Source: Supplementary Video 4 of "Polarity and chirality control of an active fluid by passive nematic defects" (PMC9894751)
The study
The authors work with purified proteins, not cells. Kinesin motors are attached through biotin-streptavidin to a fluid supported lipid bilayer and, with ATP, propel short stabilized microtubules (about 2 µm) over it. In the main experiments a layer of short, passive actin filaments with nematic order is added on top, and the authors ask how this layer affects microtubule motion and organisation.

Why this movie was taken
It is the comparison condition with no actin nematic, at a microtubule surface concentration similar to that of the main experiments. Cyan shows fluorescent (Alexa 647) microtubules gliding on the bilayer; no other component is shown. Single panel, TIRF microscopy. The printed clock runs from 00:00 to 21:30 (minutes:seconds) over 259 frames, about 5 s apart. Scale bar 50 µm; the field is about 98 µm wide. Whether the depletant methylcellulose was present here is not stated.

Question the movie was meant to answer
How do the gliding microtubules move, orient and distribute over time when no actin layer is present?

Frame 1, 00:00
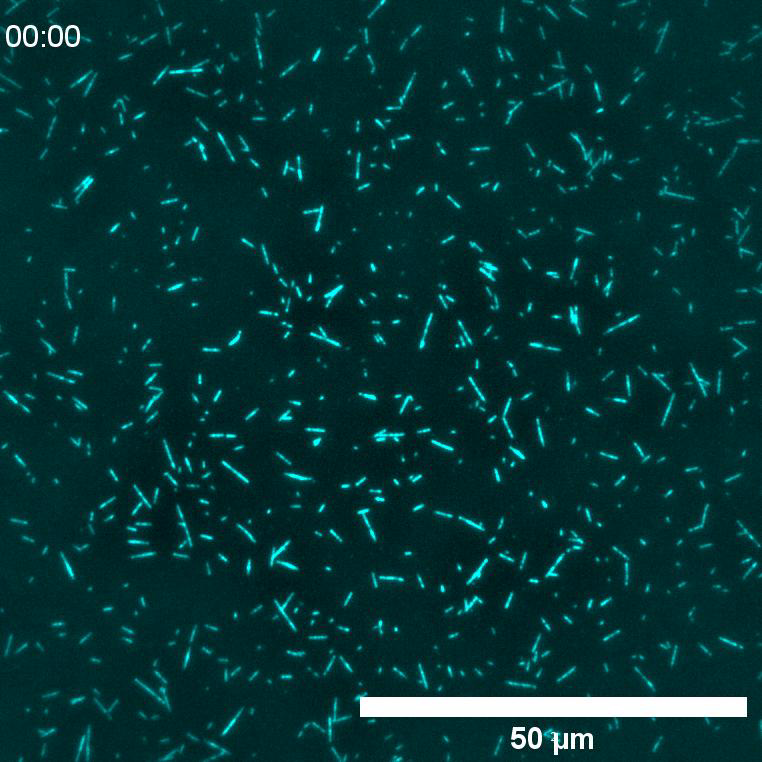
This is a minimal motility system built from purified parts. Kinesin motors, linked through biotin-streptavidin to lipids in a fluid bilayer, bind short stabilized microtubules from below, and each ATP-driven step toward a microtubule's plus end pushes the filament minus end first. Because the anchors can slip sideways in the membrane, part of each step is lost as backward motor drift, so gliding depends on how many motors share a filament and on lipid drag. Only the microtubules are labelled; motors, lipids and filament polarity are unseen. Without the actin nematic, nothing external sets a direction, so the movie tests what propulsion, rotational wandering and collisions between microtubules produce on their own.

At the start the microtubules form a sparse, apparently isotropic population. Several hundred lie scattered at all angles, from near-punctate fragments to rods of about 5 µm, with bare membrane between most of them. Density varies locally, but I see no lanes or shared axis. Some filaments meet in V, T or X shapes, and a few lie side by side; these could be chance encounters at this density or early contacts, perhaps helped by depletion if methylcellulose is present. A single frame cannot show which filaments are gliding, or how fast.

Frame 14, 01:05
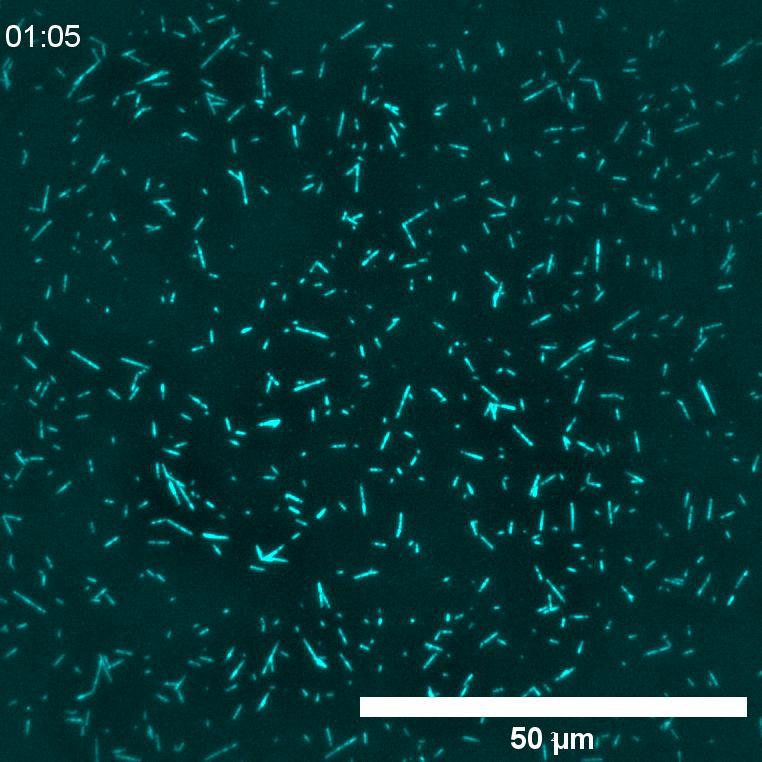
The microtubules are gliding, so the motors are working despite their slipping anchors, but most of the population moves slowly. Within a minute most filaments have changed places, yet the median trackable rod of about 2.6 to 5 µm advances at only 0.09 µm/s, and nearly three in ten cover less than 1 µm in 20 s. One long rod near the centre does better: it runs almost straight along its own axis for about 9 to 10 µm, averaging roughly 0.15 µm/s, as expected if several motors push along one filament. It covers over 4 µm in its first 20 s, then slows after meeting another filament near its leading end. Contact probably stalls it while its motors keep stepping and slip backward in the bilayer, though local motor number could also differ.

Some contacts hold. The V-shaped group left of and below the centre stays nearly in place throughout, its arms meeting at one end, which suggests mutual blocking. Elsewhere, several rods gather into a fan by 00:45 and have partly separated by 01:05, so jams can be reversible. The population still shows no shared axis or lanes: collisions have rearranged neighbours locally without ordering the field.

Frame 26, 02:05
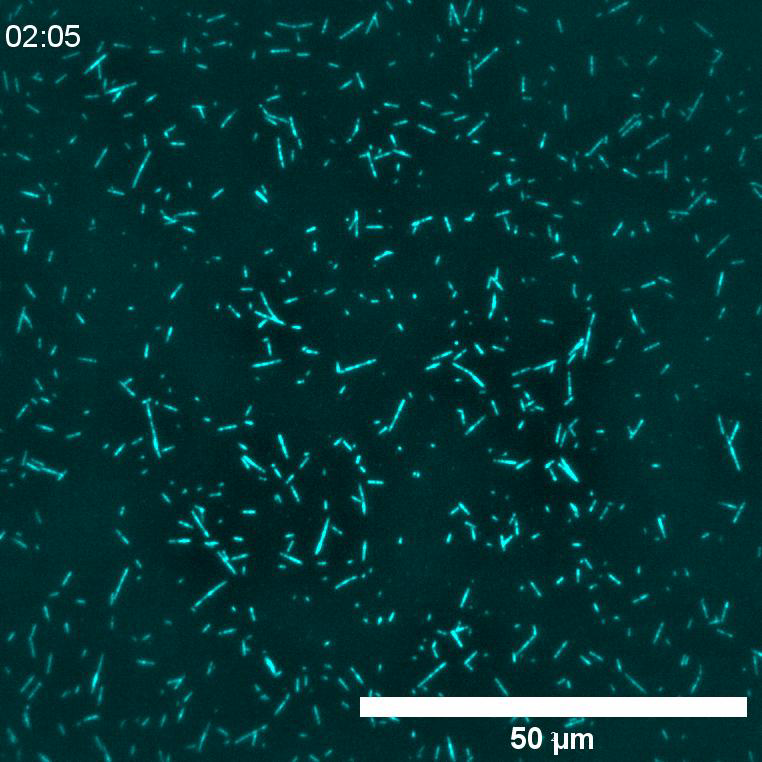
The microtubules keep gliding and scattering, and contacts between them turn out to be mostly short-lived. The V-shaped group that I described as holding opens up by about 01:25 to 01:35, so it was a temporary jam rather than a stable block. Nearby rods briefly line up into a curved chain around 01:15 to 01:25, then disperse. To the right of centre, filaments pile into a tangle near 01:55 that is already loosening by 02:05. Repeated stepping, with anchors that slip in the bilayer, probably lets filaments rotate, cross or slide past each other.

Speeds differ widely. One long rod left of centre advances roughly 6 µm in the minute (about 0.1 µm/s), while another near the centre creeps about 2 µm and an upright one below it hardly moves. Unequal motor number and local contacts could both contribute. Some neighbours lie parallel, but no common axis or lasting lane has emerged, so these collisions are not yet producing large-scale order.

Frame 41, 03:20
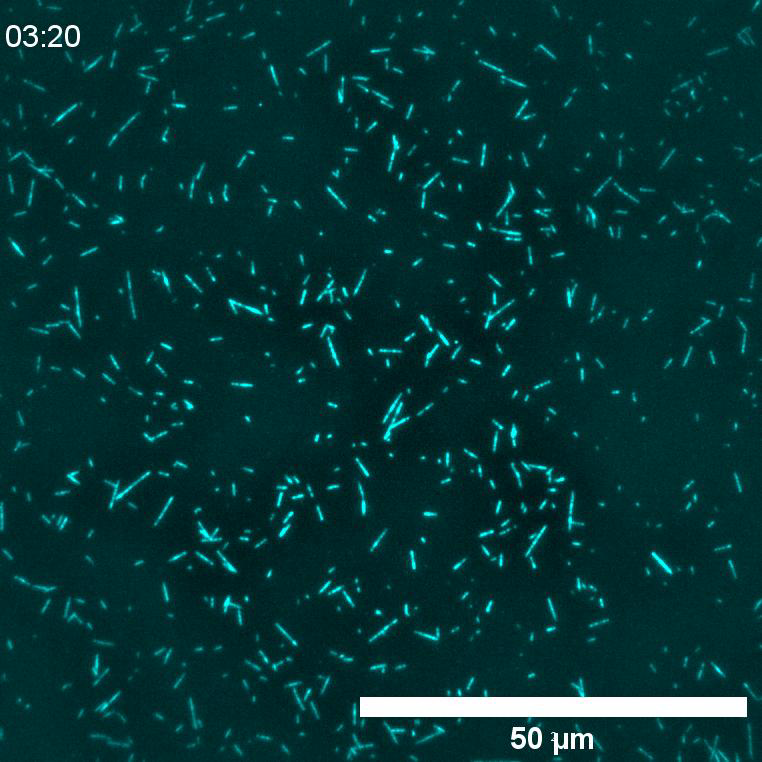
The kinesins propel most of the longer microtubules, but a sizeable minority barely move while their neighbours pass. About a fifth of the trackable rods of 2.6 to 5 µm, and a larger share of the shorter ones, cover less than 1 µm in 20 s. A bright rod right of and below centre, by contrast, glides almost straight along its own axis for about 17 µm (roughly 0.23 µm/s), faster than the rods I followed earlier. It may be two parallel filaments travelling together, since it starts as a close pair.

The long rod near the centre that was creeping is now essentially stationary, and a shorter one below it holds its place throughout. Because both stand still even without visible neighbours in the way, collisions cannot be the whole explanation. Inactive motors, immobile membrane spots or too few engaged kinesins are likelier, though unlabelled. From about 02:40 another rod glides up to the central one at about 0.25 µm/s, slows and settles alongside by 03:10, and by 03:20 a third meets them at an angle. Such pinned filaments can seed local parallel groups, but the population remains without a common axis.

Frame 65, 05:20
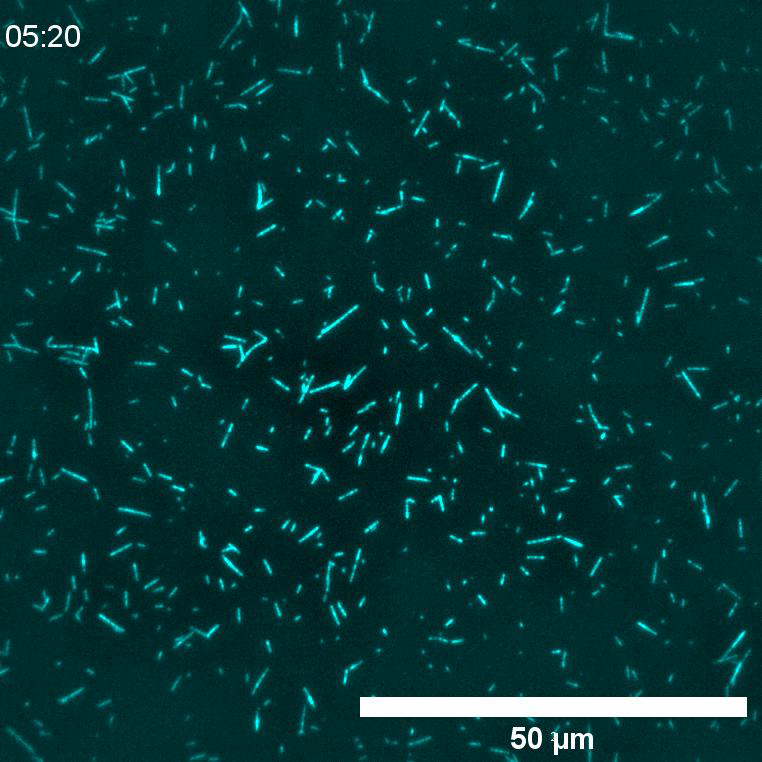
The kinesins keep the population gliding and remixing, and even the stalled filaments now move. I called the central rod and its companions pinned, but the group breaks up: it has shifted by 03:40, and rods from it are probably those slanting down past the shorter stationary filament by 04:00. That shorter rod's site is empty by 05:20. Permanent attachment or dead motors therefore look unlikely. Weak or reversible surface sticking, or temporarily too few engaged kinesins, fit better.

From 04:00, a bright rod left of centre runs almost straight for about 17 µm in 80 s (0.21 µm/s). Around 05:00 it meets other filaments in a branched tangle, yet by 05:20 it is clear of them with little change in speed or heading. The slipping anchors probably make such collisions soft, letting filaments pass without aligning. Fresh V-shapes and small tangles replace the old ones, and a few short rods near the centre lie roughly parallel, but no shared axis or lane has formed.

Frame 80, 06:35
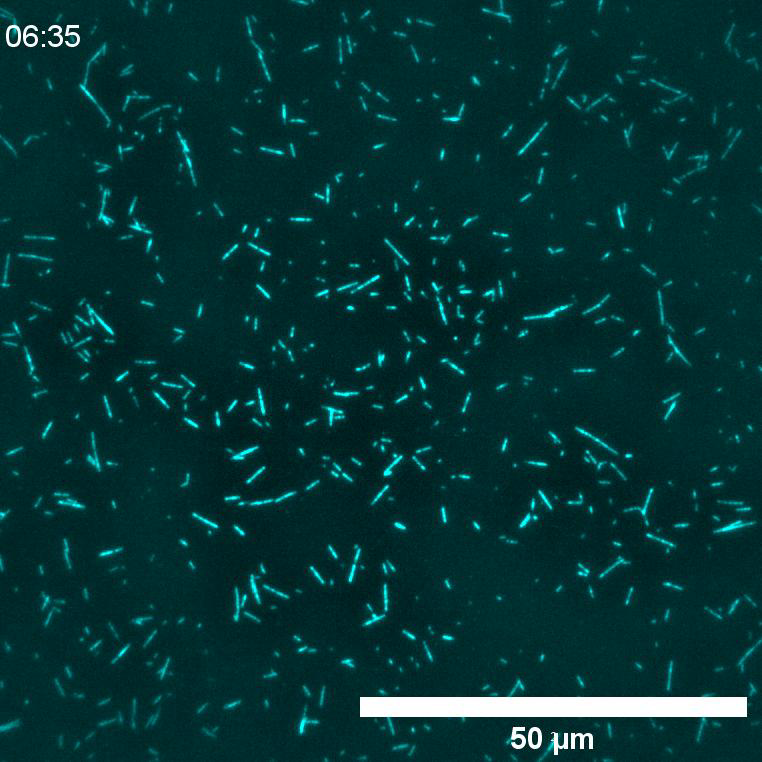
The kinesins now drive filaments faster than in the first minutes, and each filament follows its own heading. The bright rod I have followed since 04:00, still about 6.5 µm long, glides almost straight toward the upper right for about 34 µm in 75 s (roughly 0.45 µm/s), twice its own earlier speed. A neighbour heading the same way averages only about 0.2 µm/s. The gain is general: the median trackable rod of 2.6 to 5 µm now moves at about 0.22 µm/s, against 0.09 µm/s in the first minute. Better motor engagement, less anchor slip or a warming sample could each do this, but none is visible; on glass, gradual warming raised gliding speed over hours (PMC3108588).

An upright rod leaves the V-shaped group above and left of centre around 05:30 and glides steadily the opposite way, some 23 µm in 65 s (about 0.36 µm/s). That jam therefore released a filament still able to move freely.

The cluster of near-parallel short rods below the centre disperses. By 06:35 several rods instead lie nearly end to end in a shallow arc below and left of centre, resembling the earlier short-lived chain. Sparse patches also shift, but no shared axis or lane persists, so chance encounters remain a sufficient explanation for these groups.

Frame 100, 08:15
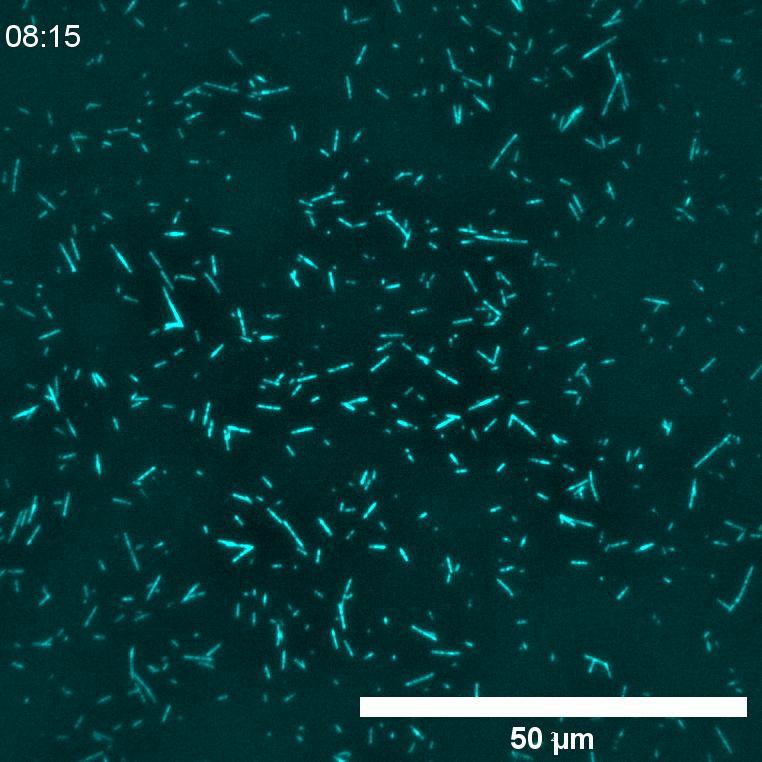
The microtubules keep colliding and separating, and the groups they form last for very different times. The shallow arc below and left of centre has broken up by 06:50, within 15 s, so its filaments were not held end to end. In the right-hand part of the field, below the centre, several rods instead gather into a roughly parallel cluster from 06:50. It stretches into a loose line by 07:40 and is largely gone by 08:15. Alignment can therefore outlast a brief crossing, perhaps because shallow-angle encounters let neighbours slide along each other, but it does not recruit a growing lane.

Left of centre, a long rod glides steadily down along its axis from 07:40, covering about 9 µm in 35 s (roughly 0.25 µm/s). By 08:15 its leading end meets a short filament in a bright V, with another rod just behind. Whether this contact stalls it is not yet clear. Orientations remain mixed across the field, so motor propulsion plus these weak, reversible contacts still produces only local, temporary order.

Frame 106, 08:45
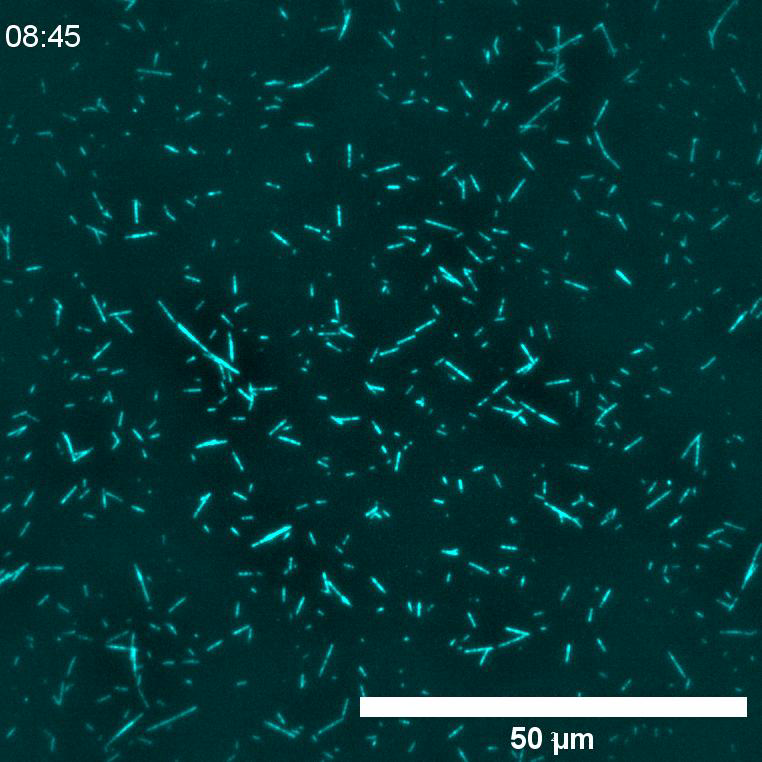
The kinesins keep the left-of-centre rod advancing, so its bright V contact did not stall it. The rod turns slightly and runs on down and to the right, carrying its leading end roughly 9 to 10 µm in 30 s (about 0.3 µm/s). The rod behind catches up and overlaps its tail, forming a line of about 14 µm by 08:45, probably from several filaments sharing one path rather than one long microtubule.

Below and left of centre, two filaments in a V close into a single bright spindle within 10 s. It stays aligned to 08:45, but shortens to about 4 µm by 08:35 and then lengthens to over 5 µm, with dimmer ends. That suggests two filaments sliding through full overlap, either antiparallel or at different speeds; their polarity is unseen. Shallow contacts can therefore align neighbours without locking them together. Elsewhere, tangles keep forming and dissolving, with no common axis.

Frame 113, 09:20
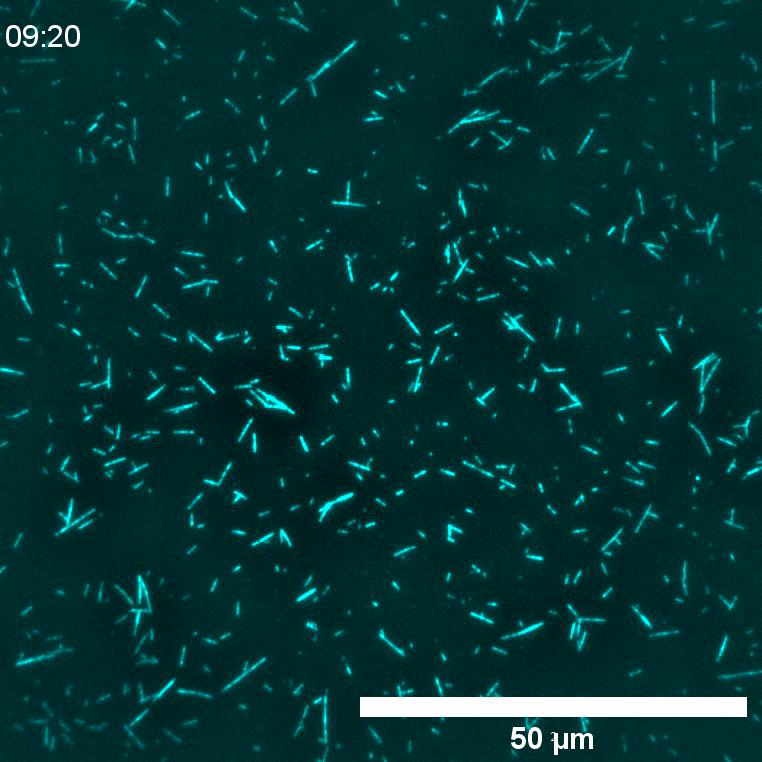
The kinesins pull apart the aligned pair I described as a spindle, supporting the idea that its two filaments were sliding past each other. The spindle lengthens to almost 7 µm by 08:50 and splits end to end by 08:55. The lower-left filament hardly moves at first, while its partner runs up and to the right at about 0.4 µm/s. Full overlap therefore did not bond them. Opposite polarities or unequal motor engagement could both separate them this way. The departing filament then meets others near 09:10, slows to roughly half that speed and forms a branched bundle that persists to 09:20.

Left of centre, the 14 µm line behaves like a loose train of microtubules. By 09:20 it has become a compact, splayed bundle about 7 µm long, its front some 8 µm farther down and to the right. Trailing filaments probably catch up or leave, though individual identities blur in the tangle. Elsewhere headings remain mixed, without a common axis.

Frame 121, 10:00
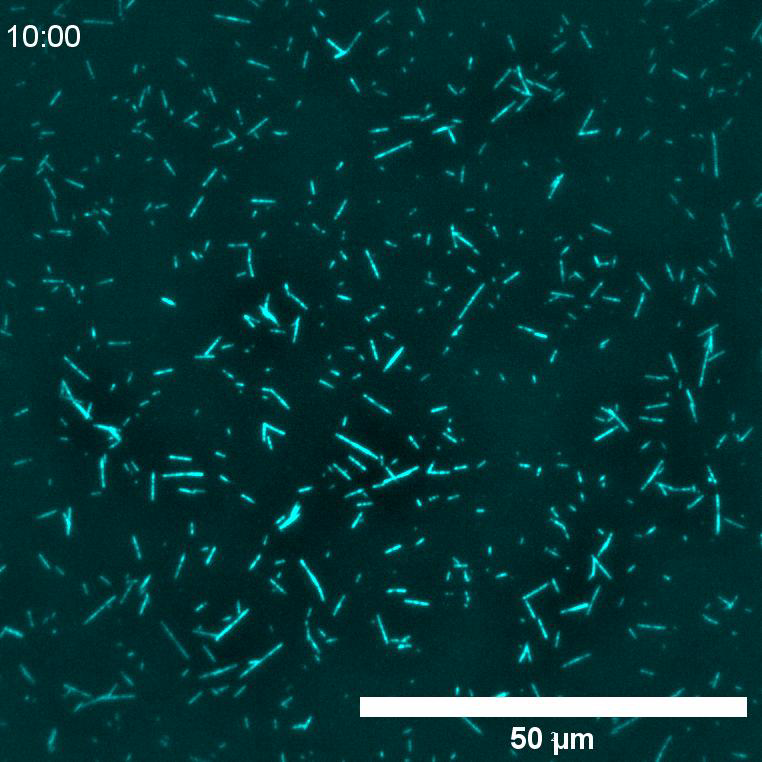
The kinesins keep driving the splayed bundle left of centre down and to the right, but as it moves it loosens into separate, nearly parallel filaments. Its leading rod covers about 12 µm in 40 s (roughly 0.3 µm/s). By 10:00 two or three shorter rods lie beside and behind it, with clear gaps between them. They share a heading for now, probably because they entered on similar paths with the same polarity, not because anything binds them.

The branched bundle below centre also resolves, straightening into a rod about 5 µm long by 09:35. It glides up and to the right at about 0.23 µm/s and by 10:00 lies across the path of the first group, a new oblique encounter whose outcome is not yet visible.

Farther down and left, rods meet to form a bent bundle by 09:55 that has compacted within 5 s, another rapid rearrangement. These streams carry different headings, so local co-movement still does not spread into a common axis.

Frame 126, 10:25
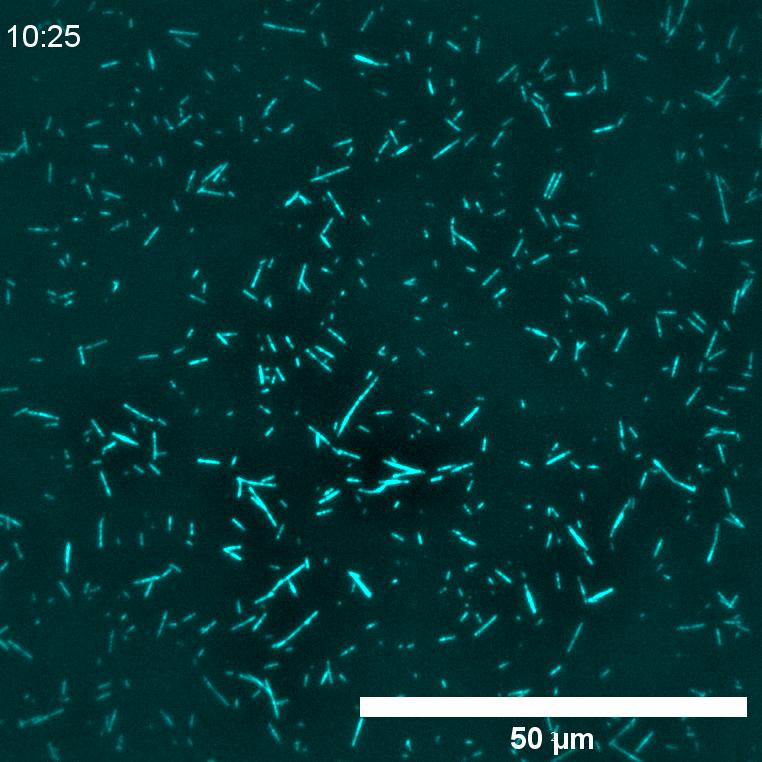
The kinesins drive the two crossing streams below centre into each other, and this time the encounter slows them. The leading rod of the down-and-right group advances at roughly 0.4 µm/s until 10:10, then its front almost stops where it converges with other filaments. By 10:15 they form a wedge pointing right, whose tip shifts only about 1 µm through 10:25. The motors probably keep stepping while blocked filaments make their anchors slip, and the rods swing toward a shallower angle, though the jam is too young to call alignment.

Just above this wedge, a compact tangle draws out into a line about 9 to 10 µm long by 10:20, gliding down and to the left. It probably holds several filaments sliding out of overlap. The compacted bent bundle down and left instead moves up and right at about 0.23 µm/s and loosens into short, near-parallel rods. Contacts can thus stall, string out or release filaments, but headings still differ and no common axis appears.

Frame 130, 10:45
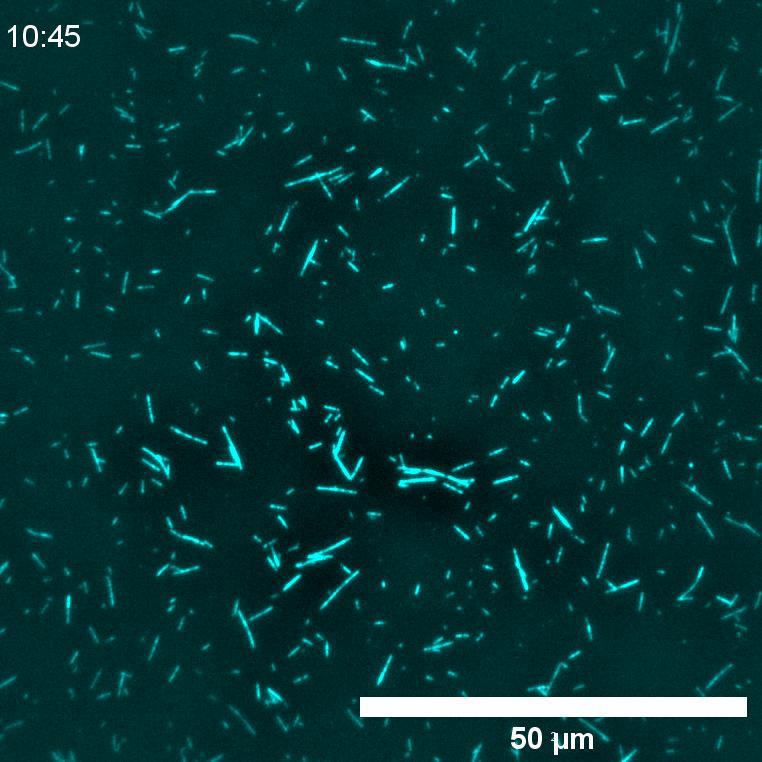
The kinesins break the wedge-shaped jam below centre by rotating its filaments rather than leaving them blocked. The wedge tip barely moves until 10:30, then its rods swing into a stack of near-parallel filaments by 10:35, and the front runs right at about 0.4 µm/s. The stack then draws out to about 9 to 10 µm with a splitting front by 10:45. So this contact did produce alignment, but its members are already sliding past one another. Once the angles become shallow, their motors probably no longer push against each other and the anchors slip less.

The nearby 9 to 10 µm line does the opposite. It runs down and left into other filaments and collapses into a bent zigzag by 10:45. Farther below, two rods meeting almost at right angles at 10:35 are a compact, largely aligned bundle 10 s later, while an unobstructed long rod beside them glides up and right at about 0.4 µm/s. Alignment stays local, and the field keeps mixed orientations.

